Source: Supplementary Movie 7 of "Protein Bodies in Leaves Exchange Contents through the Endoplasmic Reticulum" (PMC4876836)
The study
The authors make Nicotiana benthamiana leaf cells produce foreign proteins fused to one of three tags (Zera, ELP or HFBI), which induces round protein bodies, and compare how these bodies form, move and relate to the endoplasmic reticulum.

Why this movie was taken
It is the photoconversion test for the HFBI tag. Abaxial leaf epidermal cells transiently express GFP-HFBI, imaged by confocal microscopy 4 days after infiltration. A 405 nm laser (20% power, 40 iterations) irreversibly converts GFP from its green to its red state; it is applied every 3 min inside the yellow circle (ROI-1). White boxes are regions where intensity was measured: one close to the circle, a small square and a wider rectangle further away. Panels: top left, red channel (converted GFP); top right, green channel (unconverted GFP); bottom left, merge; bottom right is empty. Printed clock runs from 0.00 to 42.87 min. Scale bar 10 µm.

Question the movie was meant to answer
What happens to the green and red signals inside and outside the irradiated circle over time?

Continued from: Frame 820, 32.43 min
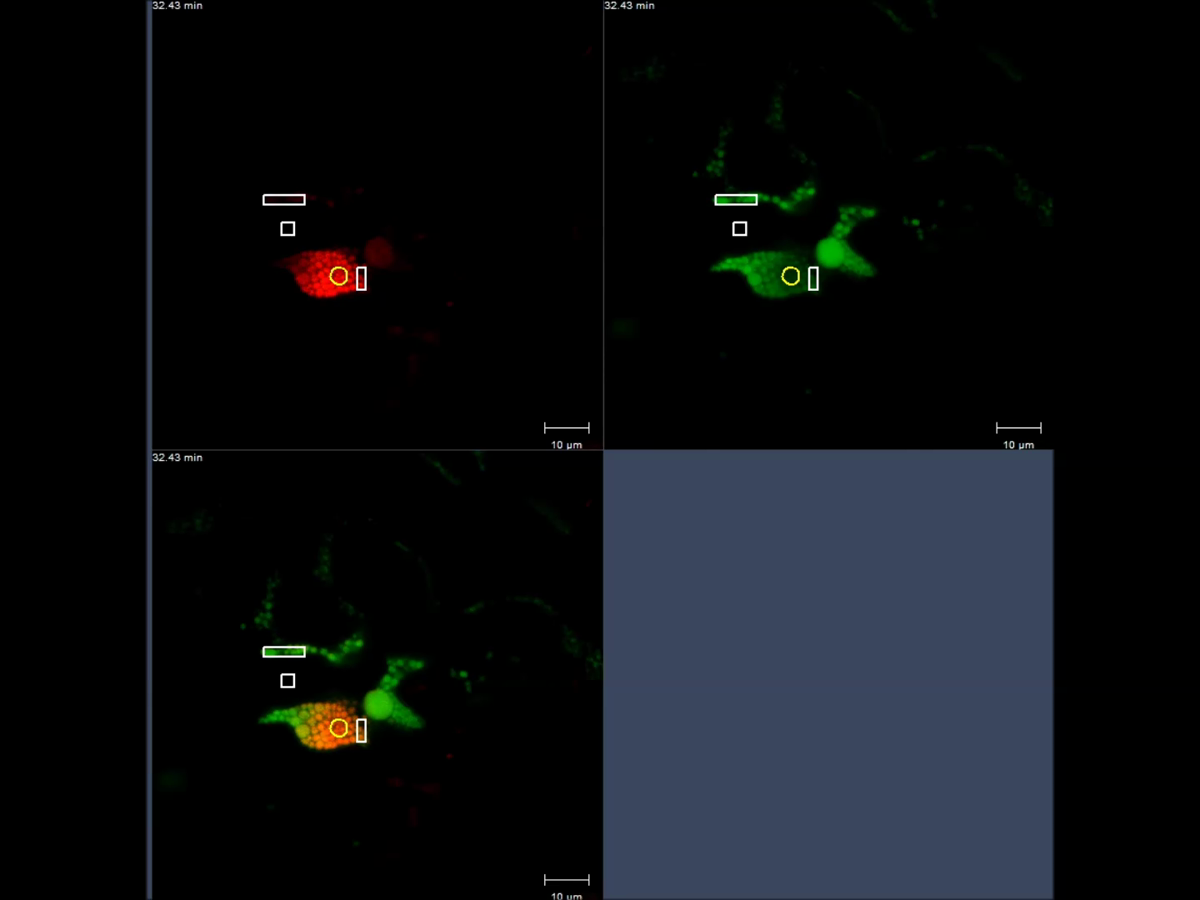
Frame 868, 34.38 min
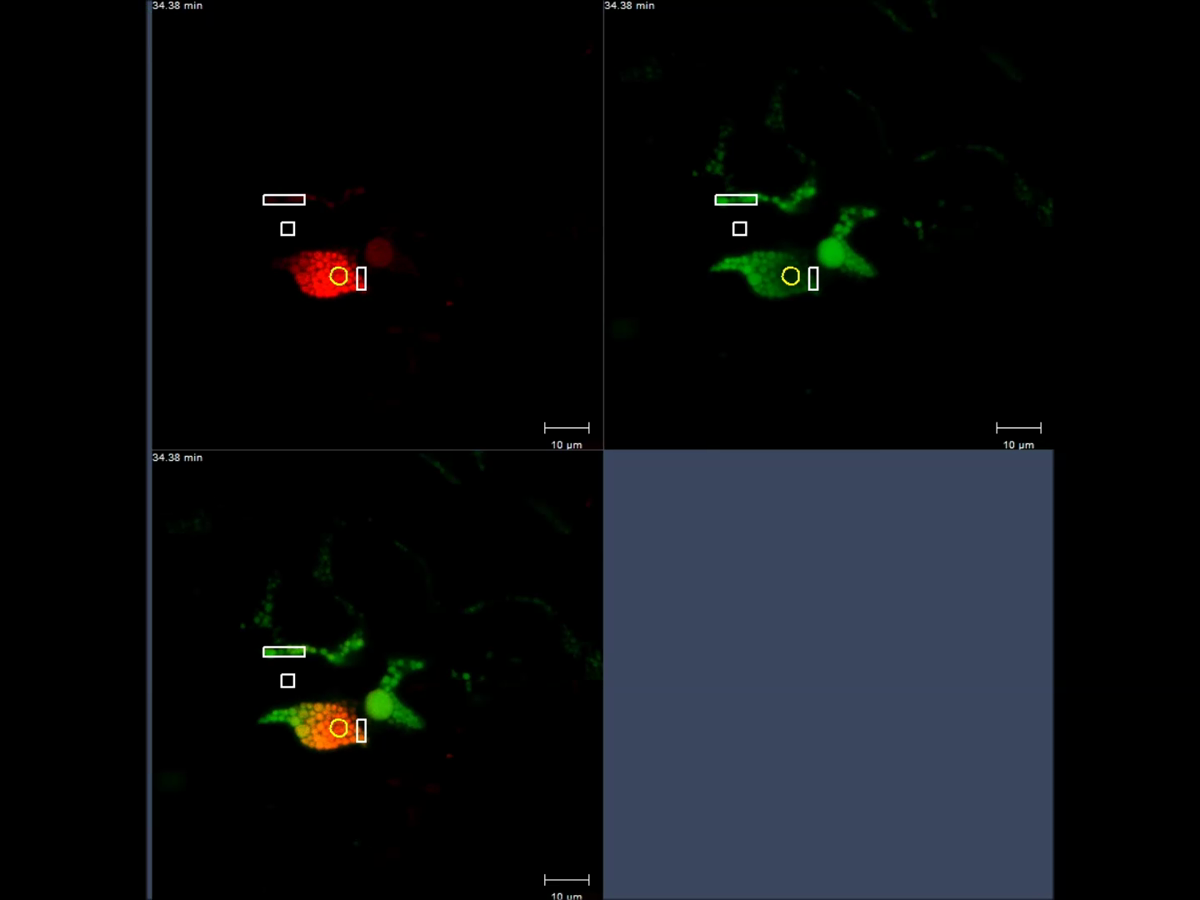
The twelfth pulse tops up converted GFP-HFBI after the circle has refilled to about 35% of its original unconverted brightness. The pulse cuts this to about 21%, and it is back to about 26% by 34.38 min. Converted protein drifts down until 33.15 min, jumps by 33.50 min in core and flanks together, then loses only a little by 34.38 min. The bodies stay in place, and those nearer the tip of the mass also take up more converted protein, so the labelled front is still moving outward in small steps.

The large sphere's converted signal steps up with the pulse, gains slightly over the next half minute and then levels off. The step suits weak stray conversion or fast transfer during the pulse; the later part suits delivery.

The strand beside the wide rectangle carries converted signal that follows its bodies to the far end. Bleed-through is unlikely, because other bodies of similar unconverted brightness show none. Simple scatter also fits poorly: the strand, about 21 µm from the circle, is brighter in converted protein than the similarly stocked bodies beyond the sphere, about 16 µm away. Long-range passage through the ER is therefore the better reading, though not proven.

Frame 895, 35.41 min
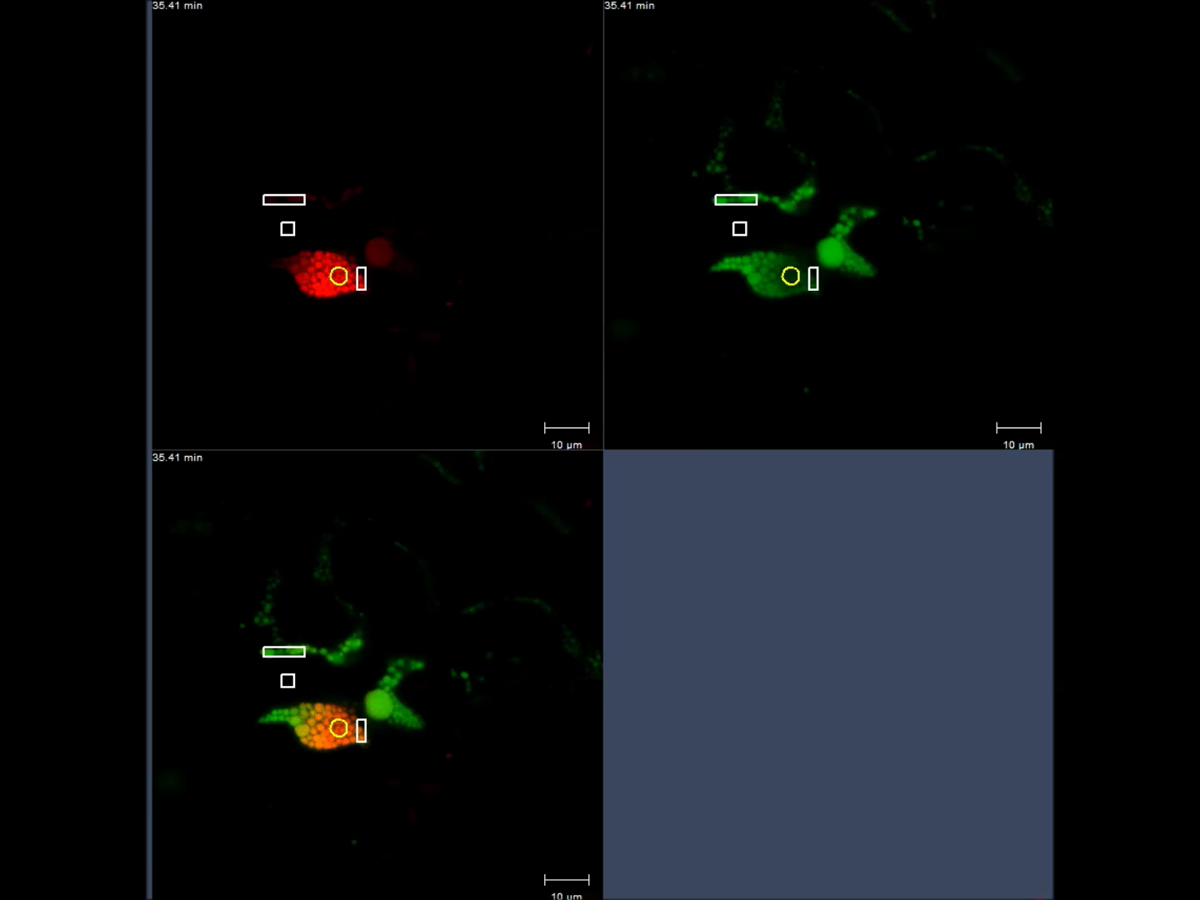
The packed bodies keep about nine tenths of their converted GFP-HFBI in this pulse-free minute, while unconverted protein continues to return to the circle, where its signal rises by about 15%. The small round bodies keep their places and stay distinct from the dimmer gaps between them, and the gradient toward the unconverted tip of the mass persists. Exchange between bodies is therefore real but slow compared with a minute, probably because self-associated HFBI leaves little protein free to move. Imaging bleach could explain part of the small loss of converted signal, though not the return of unconverted protein.

Bodies along the edge of the mass nearest the dark area lose both signals together. They are probably withdrawing or leaving the focal plane, so their fading should not be read as loss of content.

The strand beside the wide rectangle does not build on its faint converted signal, and the large sphere's weak signal does not rise. Any supply to them over this minute is too small to outweigh imaging loss.

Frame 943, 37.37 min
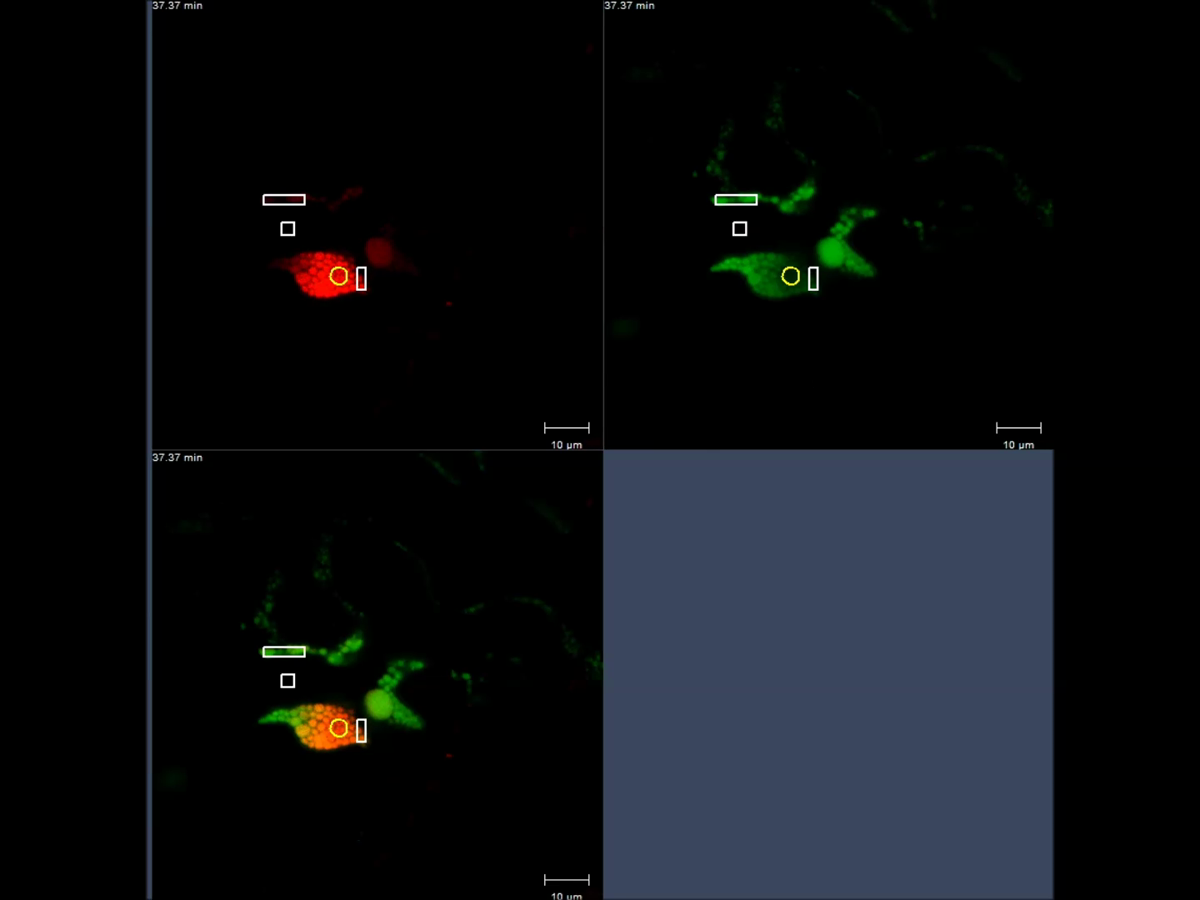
The thirteenth pulse adds converted GFP-HFBI to bodies that had kept most of their earlier load. Unconverted signal in the circle reaches about 32% of its starting brightness before the pulse, falls to about 20% and has begun to recover by 37.37 min, so the bodies there go on receiving convertible protein. Converted protein fades a little to 36.00 min, steps up by 36.49 min in core and flanks together, then declines slightly in the circle by 37.37 min. The bodies keep their places and hold most of their protein.

The strand beside the wide rectangle gains converted signal by 36.49 min, continues to gain for about half a minute, and now traces a clear line. Its unconverted signal does not brighten to match within the rectangle, so bleed-through is unlikely and some converted protein is probably present there. The large sphere behaves in the same way. The initial step suits stray conversion or delivery during the pulse, and the further rise suits continuing delivery through the ER. Bodies at the far end of the strand have become larger and brighter in unconverted protein, perhaps by gathering or fusing there.

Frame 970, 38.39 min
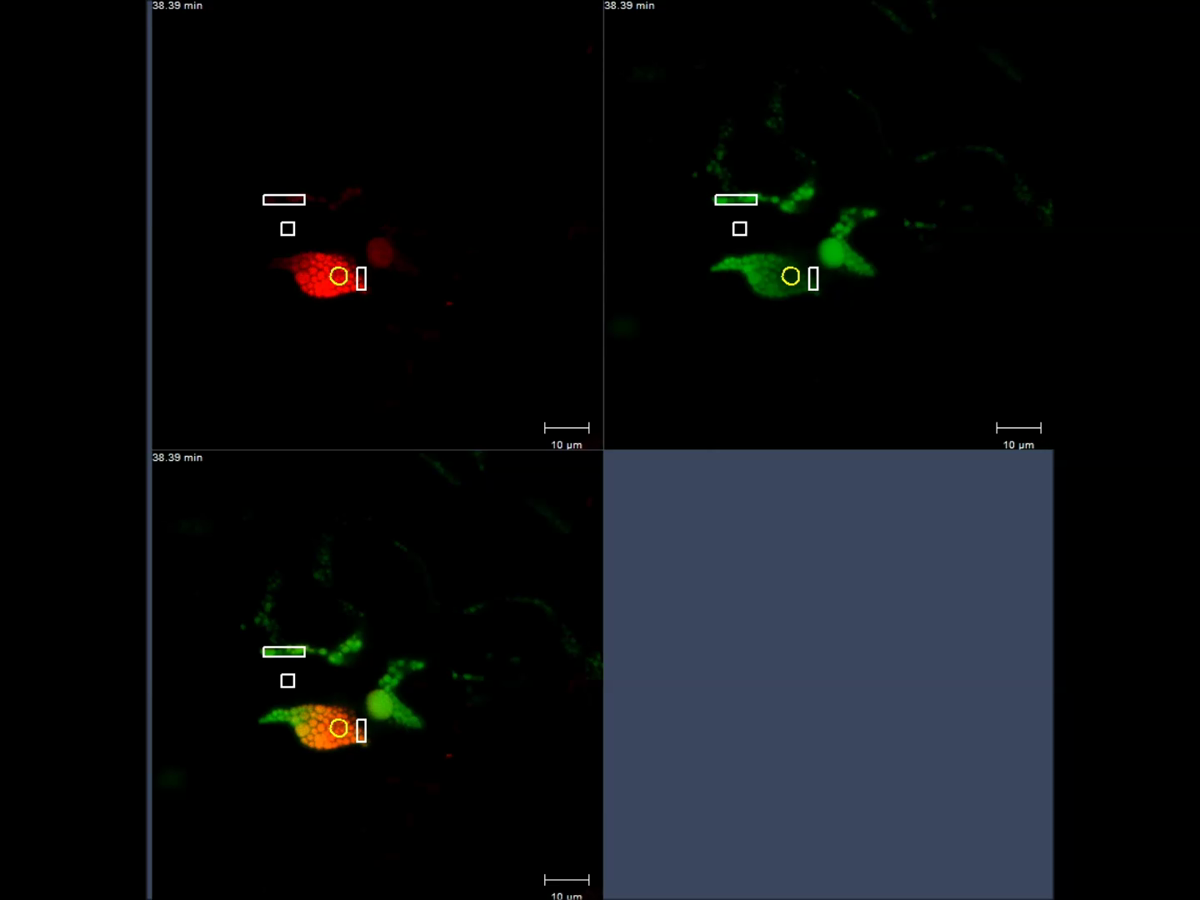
The packed bodies keep most of their converted GFP-HFBI through this pulse-free minute, while the circle again takes in unconverted protein, whose signal there rises by about a fifth to a quarter. Converted signal in the circle falls by about a tenth, whereas the flank toward the tip changes little. Bodies in the circle are thus exchanging some of their content, with no neighbour visibly brightening. The small bodies stay in place, and the gradient toward the unconverted tip of the mass holds its position. This fits protein held largely inside each body by HFBI self-association, with a minority free to move through the ER or between touching bodies; the brightest flank is close to display saturation, so small changes there could be hidden.

The edge of the mass facing the former dark area continues to lose both signals, as if those bodies were moving out of the focal plane.

The strand beside the wide rectangle keeps its converted signal but fades a little, as does the large sphere. Whatever put converted protein there at the last pulse no longer outweighs imaging loss, so a slow supply offset by bleaching is possible.

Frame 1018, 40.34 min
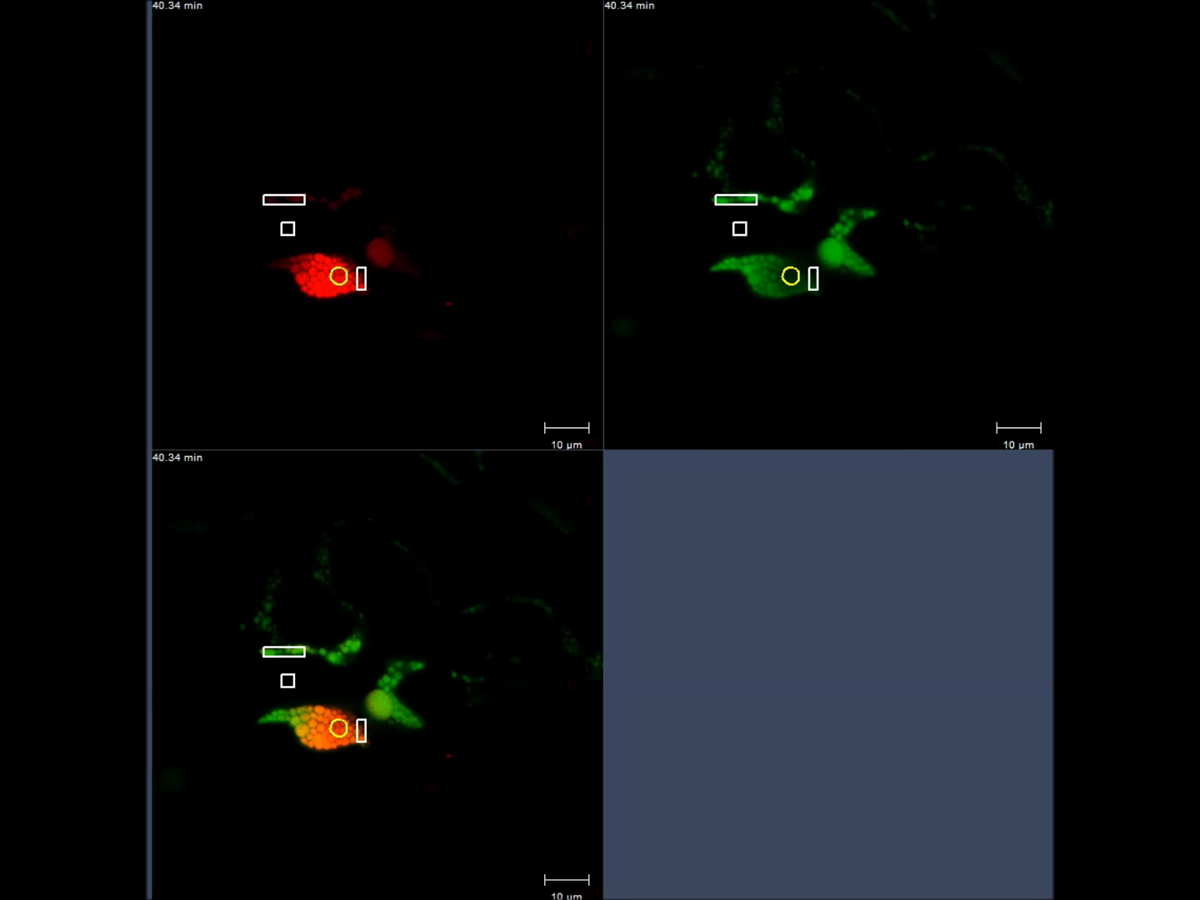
The fourteenth pulse adds converted GFP-HFBI to bodies that had kept most of their earlier load. Unconverted signal in the circle stands near 31% of its starting brightness before the pulse, falls to about 19% by 39.46 min and is rising again at 40.34 min, so exchange with the surroundings is still under way. The converted pool changes little to 38.97 min, rises by 39.46 to 39.61 min across core and flanks, then largely holds to 40.34 min. The bodies keep their places, and those at the tapering tip of the mass remain mostly unconverted. The formerly pale body on the flank now nearly matches its neighbours in converted signal, so close neighbours have slowly approached each other, although both are near display saturation.

The large sphere and the bodies beside it gain converted signal, as does the strand beside the wide rectangle with the bodies at its end. The sphere's unconverted signal is lower, so bleed-through is an unlikely cause. These gains begin with the pulse and go on for about half a minute before levelling off. Protein could leave through the ER during and just after the pulse; stray conversion could add to the first step.

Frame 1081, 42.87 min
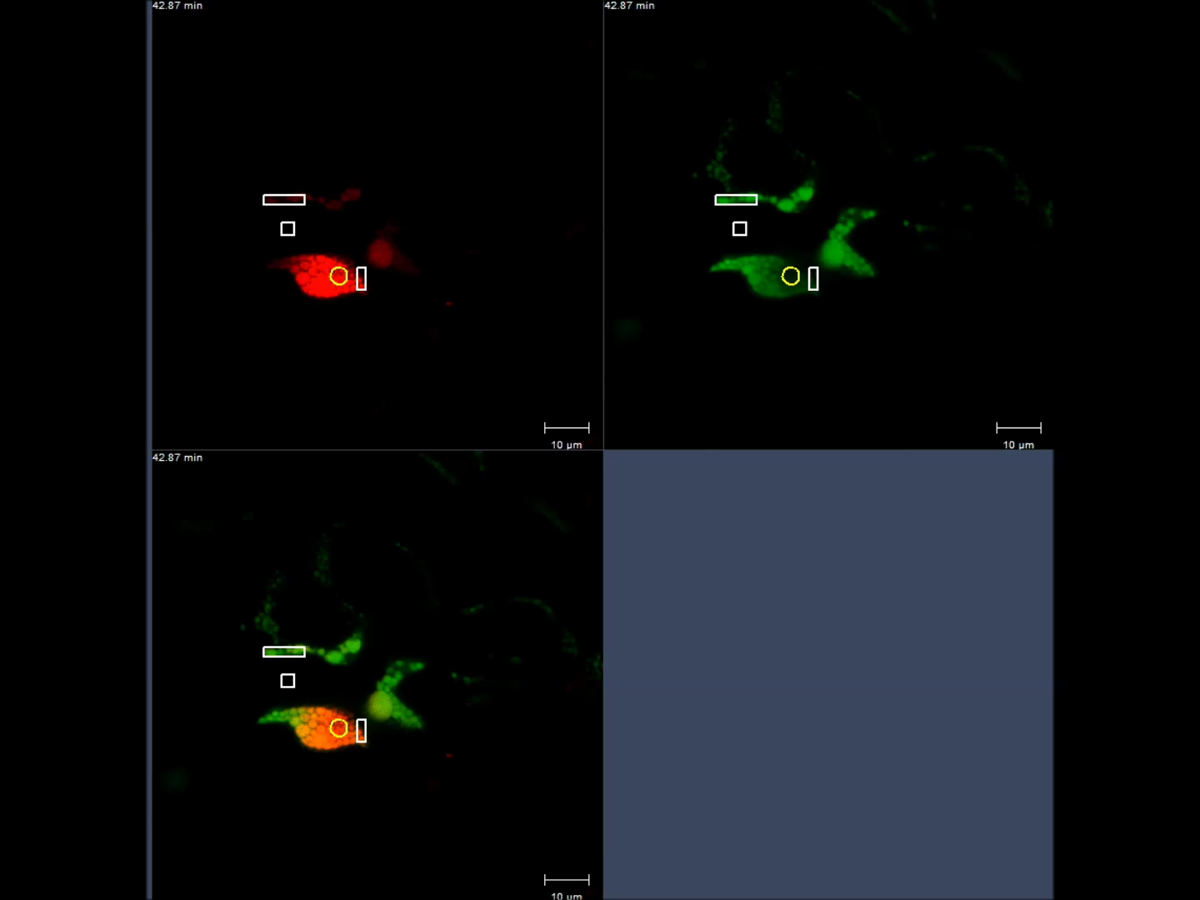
The fifteenth pulse enriches converted GFP-HFBI once more, after the circle has refilled to about 30% of its original unconverted brightness; the pulse takes it back to about 20%. The converted pool dims to 42.09 min, steps up by 42.44 min, and many bodies near the circle then merge in brightness, partly because the display saturates. The bodies tapering toward the tip of the mass stay mostly unconverted. The large sphere with its neighbours, and the strand with its end bodies, gain converted signal with the pulse and continue to gain to 42.87 min while the circle dims slightly.

Over the whole movie, each pulse removed unconverted protein from the circle and the next three minutes returned much of it, on a falling baseline, while converted protein built up there, in flanking bodies, and more weakly at a distance. This fits bodies that hold much of their HFBI fusion yet exchange it over minutes with their neighbours and, probably through connecting ER, with distant bodies. More distant strands that hold unconverted protein never gained converted signal. Stray conversion could still contribute to the first step at each pulse.

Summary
The leaf cell stores GFP-HFBI in ER-derived round bodies, probably held together by HFBI self-association. Fifteen pulses, about 3 min apart, converted part of this store. Each pulse cut unconverted signal in the circle (by about half at first, then by a third to two fifths), and it then climbed back until the next pulse. From the fourth pulse on, roughly 70 to 100% of each loss was regained, on a baseline that sank from about 60% to 30% of the starting brightness. Converted signal in the circle did the reverse: it jumped and then declined. The kymograph line, which crosses bodies outside the circle, shows the same steps, with stripes marking bodies that stayed nearly in place. The bodies therefore exchange protein over minutes while retaining much of it.

The labelled territory widened from about 60 to 180 µm² over the first seven pulses, then kept pushing toward the tip of the mass. Converted protein was barely detectable in the large sphere and distant strand by 7.80 min, filled the sphere's outline faintly by 13.57 min, and strengthened in both to 42.87 min. The sphere and strand rise with each pulse, gain a little more for about half a minute, then decline, so transfer during and after the pulse is likely and stray conversion may contribute.

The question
Inside the circle, converted signal peaks at each pulse and its low points rise, while unconverted signal falls and partly recovers in a saw-tooth. Outside, flanking bodies gain converted and lose unconverted signal. The nearby box gains converted signal from about 4 to 8 min onward, reaching about half the flank's level, and loses most of its unconverted signal, partly because bodies there leave the plane. The large sphere and distant strand gain weak converted signal; the sphere's unconverted signal is lower after about 30 min, when focus also shifts, whereas the strand shows no drainage. The small square stays empty.

Exchange is the best explanation. Bleed-through is unlikely, because a further strand of the same unconverted brightness stays free of converted signal. Distance alone fails too: the strand, about 21 µm away, ends brighter in converted protein than similarly stocked bodies about 16 µm away. Imaging light is an unlikely converter, since 488 nm alone gave no red form of purified EGFP (PMC4493561). In the companion Zera movie, converted signal declined slowly in place and nearby bodies did not gain. A commentary by the same group states that converted ELP and HFBI fusions passed to surrounding and then distant bodies via the ER, and Zera much more slowly (PMC5425386). This movie alone does not show the ER path, and stray light at the pulse is not fully excluded.

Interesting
Converted signal in the circle falls by more than half after the first pulse but by only about a fifth after late ones. Neighbours already loaded with converted protein would reduce net outflow, whereas simple bleaching should remove a constant fraction. Confidence is moderate, since display saturation could hide late loss. Test: one pulse followed by long tracking, an imaging-only control, and the same pulse in fixed tissue.

One larger body on the flank starts rich in unconverted protein and holds about a third of its neighbours' converted signal at 10.76 min, two thirds at 26.63 min and over four fifths by 32.43 min, as its unconverted signal falls. Adjacent bodies may equilibrate over tens of minutes, more slowly when large. Confidence is moderate, because neighbours approach saturation. Test: convert single bodies of different size and fit exchange rates.

Bodies at the end of the distant strand enlarge and brighten in unconverted protein from about 7 min onward. They may be gathering, fusing or growing as synthesis continues. Over the same time the mass separates from the sphere, its edge beside the former dark area fades in both channels, and the dark round area about 11 µm across loses its rim. Slow sample drift in depth could explain all of these. The dark area may be a nucleus bounded by ER. Confidence is low. Test: volume imaging over hours with a nuclear marker, with and without cycloheximide.

